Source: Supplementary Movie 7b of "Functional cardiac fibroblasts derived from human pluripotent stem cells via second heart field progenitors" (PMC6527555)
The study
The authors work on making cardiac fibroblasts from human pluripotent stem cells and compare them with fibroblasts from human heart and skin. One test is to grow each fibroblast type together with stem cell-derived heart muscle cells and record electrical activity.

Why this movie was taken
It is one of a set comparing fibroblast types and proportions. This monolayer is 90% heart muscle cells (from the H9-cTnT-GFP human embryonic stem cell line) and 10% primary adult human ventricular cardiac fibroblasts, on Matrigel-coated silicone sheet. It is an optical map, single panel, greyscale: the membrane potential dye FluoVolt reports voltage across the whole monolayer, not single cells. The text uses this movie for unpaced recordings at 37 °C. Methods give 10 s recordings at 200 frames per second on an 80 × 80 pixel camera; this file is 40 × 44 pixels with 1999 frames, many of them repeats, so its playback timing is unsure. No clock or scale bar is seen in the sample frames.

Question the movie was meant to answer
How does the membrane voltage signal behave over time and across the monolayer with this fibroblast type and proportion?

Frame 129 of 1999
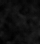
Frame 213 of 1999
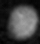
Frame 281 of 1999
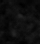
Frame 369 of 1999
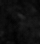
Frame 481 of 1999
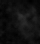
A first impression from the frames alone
The centre holds depolarisation longest, with a steep recovery border against the origin side. The origin sector has largely withdrawn by frames 229, 343, 1654, 1768 and 1882, while the adjoining centre stays bright across an oblique, fairly abrupt border. The earlier own-peak measurements gave about 56 frames in the centre, 46 near the origin and 43 on the far side, so neither firing order nor dye brightness explains the pattern. Coupling normally smooths such differences (established knowledge). The pattern may reflect regional potassium or calcium current, fibroblast load near the rim, or reduced coupling. Dispersion of this kind can favour re-entry when an early beat arrives, although none occurs here.

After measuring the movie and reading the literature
Voltage signal lasts longest mid-sheet in one culture
In one of the four evenly beating heart-muscle sheets measured, each beat's voltage signal lasted about a third longer in the middle than around the rim; whether this is electrical or comes from the tissue moving is not settled.

The tests that would settle the cause could not be run: blocking contraction, pacing from the other side, staining this sheet, or measuring a second sheet of the same mix. What follows separates what is seen from what is inferred.

Seen: in this one sheet, the middle outlasts the rim on 16 of 16 scored beats, by 13.4-15.1 frames at half height. Duration is about 56 frames at the centre, 45 at the origin and 40-44 at other edges, or roughly 280 ms against 200-225 ms at the stated frame rate. Odd and even beats agree (r = 0.996).

The first reader's border needs correcting. Duration is a smooth dome that falls toward the whole rim. Recovery time changes fastest beside the origin, over about 10 pixels, wider than blur would make a step. About one third of that slope is firing delay and two thirds duration. The far rim is as short-lived but fires late, which hides its border. Firing order does matter a little: at equal depth the origin side lasts 4-5 frames longer.

A simulated sheet with one action potential, the measured firing order and blur gives no dome. Conduction slows toward the rim, so a gradient in cell density, fibroblast share or coupling is the leading idea, at about 50%. That is inference, and the slowing is not independent of depth.

Contraction is a serious rival. No motion blocker is named for recording. Registration after the upstroke moves only 0.1-0.3 pixel, but one bright streak's centroid moves about 0.9 pixel, larger shifts appear during the upstroke, and the control recovered only half of a known move. Parts of the centre also sit slightly below the pre-beat level afterwards. The tail-free end of the central signal argues against motion without excluding it.

Across sheets, 0 of 3 other coherent recordings show a strong dome; hPSC-fibroblast and skin-fibroblast sheets lean the same way by about 3% and 7%, against 31% here. The broken-up 50% sheet with the same fibroblast shows none. Nothing can be credited to adult cardiac fibroblasts.

Fig. 10 shows rate, velocity, line plots and condition-average duration, not regional recovery; its 10% haV-CF bands look even by eye. Regional duration differences inside coupled human stem cell-derived heart tissue are already published (PMC4700458). What remains is a repeatable, edge-following pattern in one sheet, of unsettled cause.

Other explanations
1. Contraction artefact, about 33% as main cause. For: blebbistatin is named only in the plating medium and no uncoupler is named for recording. Gathering of dye toward the centre would give a radial late brightening, up to about 0.4 of AP height here. The bright streak's centroid moves about 0.9 px in rows from beat step 13 to 18 and 2 px by step 21. Whole-interior registration also gave 0.3-1.1 px shifts at steps 11-12, during the upstroke when the wave confounds it. Against: registration from step 13 to 18 gives only about 0.1-0.3 px, the second bright spot moves about 0.3-0.4 px, and uneven fading can mimic streak motion. The shift control recovered only about half of a known move, so small strain is not excluded. The excess peaks more tightly in local time (SD 1.95 frames) than absolute time (SD 3.0), over a limited range of activation times.

2. Electrotonic and boundary effects alone, about 14%. For: APD-activation r = -0.64, longer origin side at equal depth, boundary strengthening in PMC3792354. Against: the origin rim fires first yet is shorter than the centre, and 3 of 3 other coherent sheets are nearly flat.

3. Blur, dye brightness or scaling, about 3%. Synthetic blur gives no dome; below 5 px depth APD-amplitude r = 0.28 against 0.76 for depth; no saturation (maximum 208). Over the whole mask APD-amplitude r is 0.73-0.75, largely from the blurred edge.

4. A discrete uncoupled sector at the origin: not supported; the wave leaves smoothly and APD rises gradually.

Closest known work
Nearest: PMC4700458 (opened, passages). Optical APD80 maps of human ES cell-derived cardiac clusters, paced and with blebbistatin, show distinct long and short regions inside a cluster, with differences of about 100 ms. Same: mm-scale APD differences within a connected hESC-myocyte preparation. It says no sharp gradients at edges. Left as new here: only a radial, edge-following form in one unpaced fibroblast co-culture sheet, without motion block.

PMC3792354 (opened): firing order shortens APD along the path and boundaries strengthen this; whole heart and wedge; does not predict a short origin rim.

PMC4736407 (opened): adult cardiac fibroblasts lengthen APD50 in ES-cell myocytes; no spatial map in the passages read.

PMC10480244 (opened): myofibroblasts lengthen hiPSC-CM APD90; values spatially averaged.

PMC7789971 (opened): density alters Kir2.1 and upstroke; blocking IK1-like current changed APD90 negligibly.

PMC5570338 (opened): FluoVolt monolayer APD relatively homogeneous before drug; mentions probable subtle motion artefact late in the signal.

PMC10952556 (opened): contraction is a significant challenge for optical mapping, monolayers included.

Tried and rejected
Blur plus firing order as sole source: simulated, no dome. Dye amplitude: weak once the blurred edge is removed. Drift or bleaching: gap constant over 16 beats. Saturation or frozen frames: maximum 208, one duplicate among the decoded frames. Sharp oblique border: wider than a blurred step. Texture tracking: first script failed; the rerun is only a weak bound, and its streak result leans toward motion. Outline position: the left edge moved inward and the right edge outward, but the passing wave does this too, so not used. A radial-strain fit with known-strain controls was not run for lack of calls.

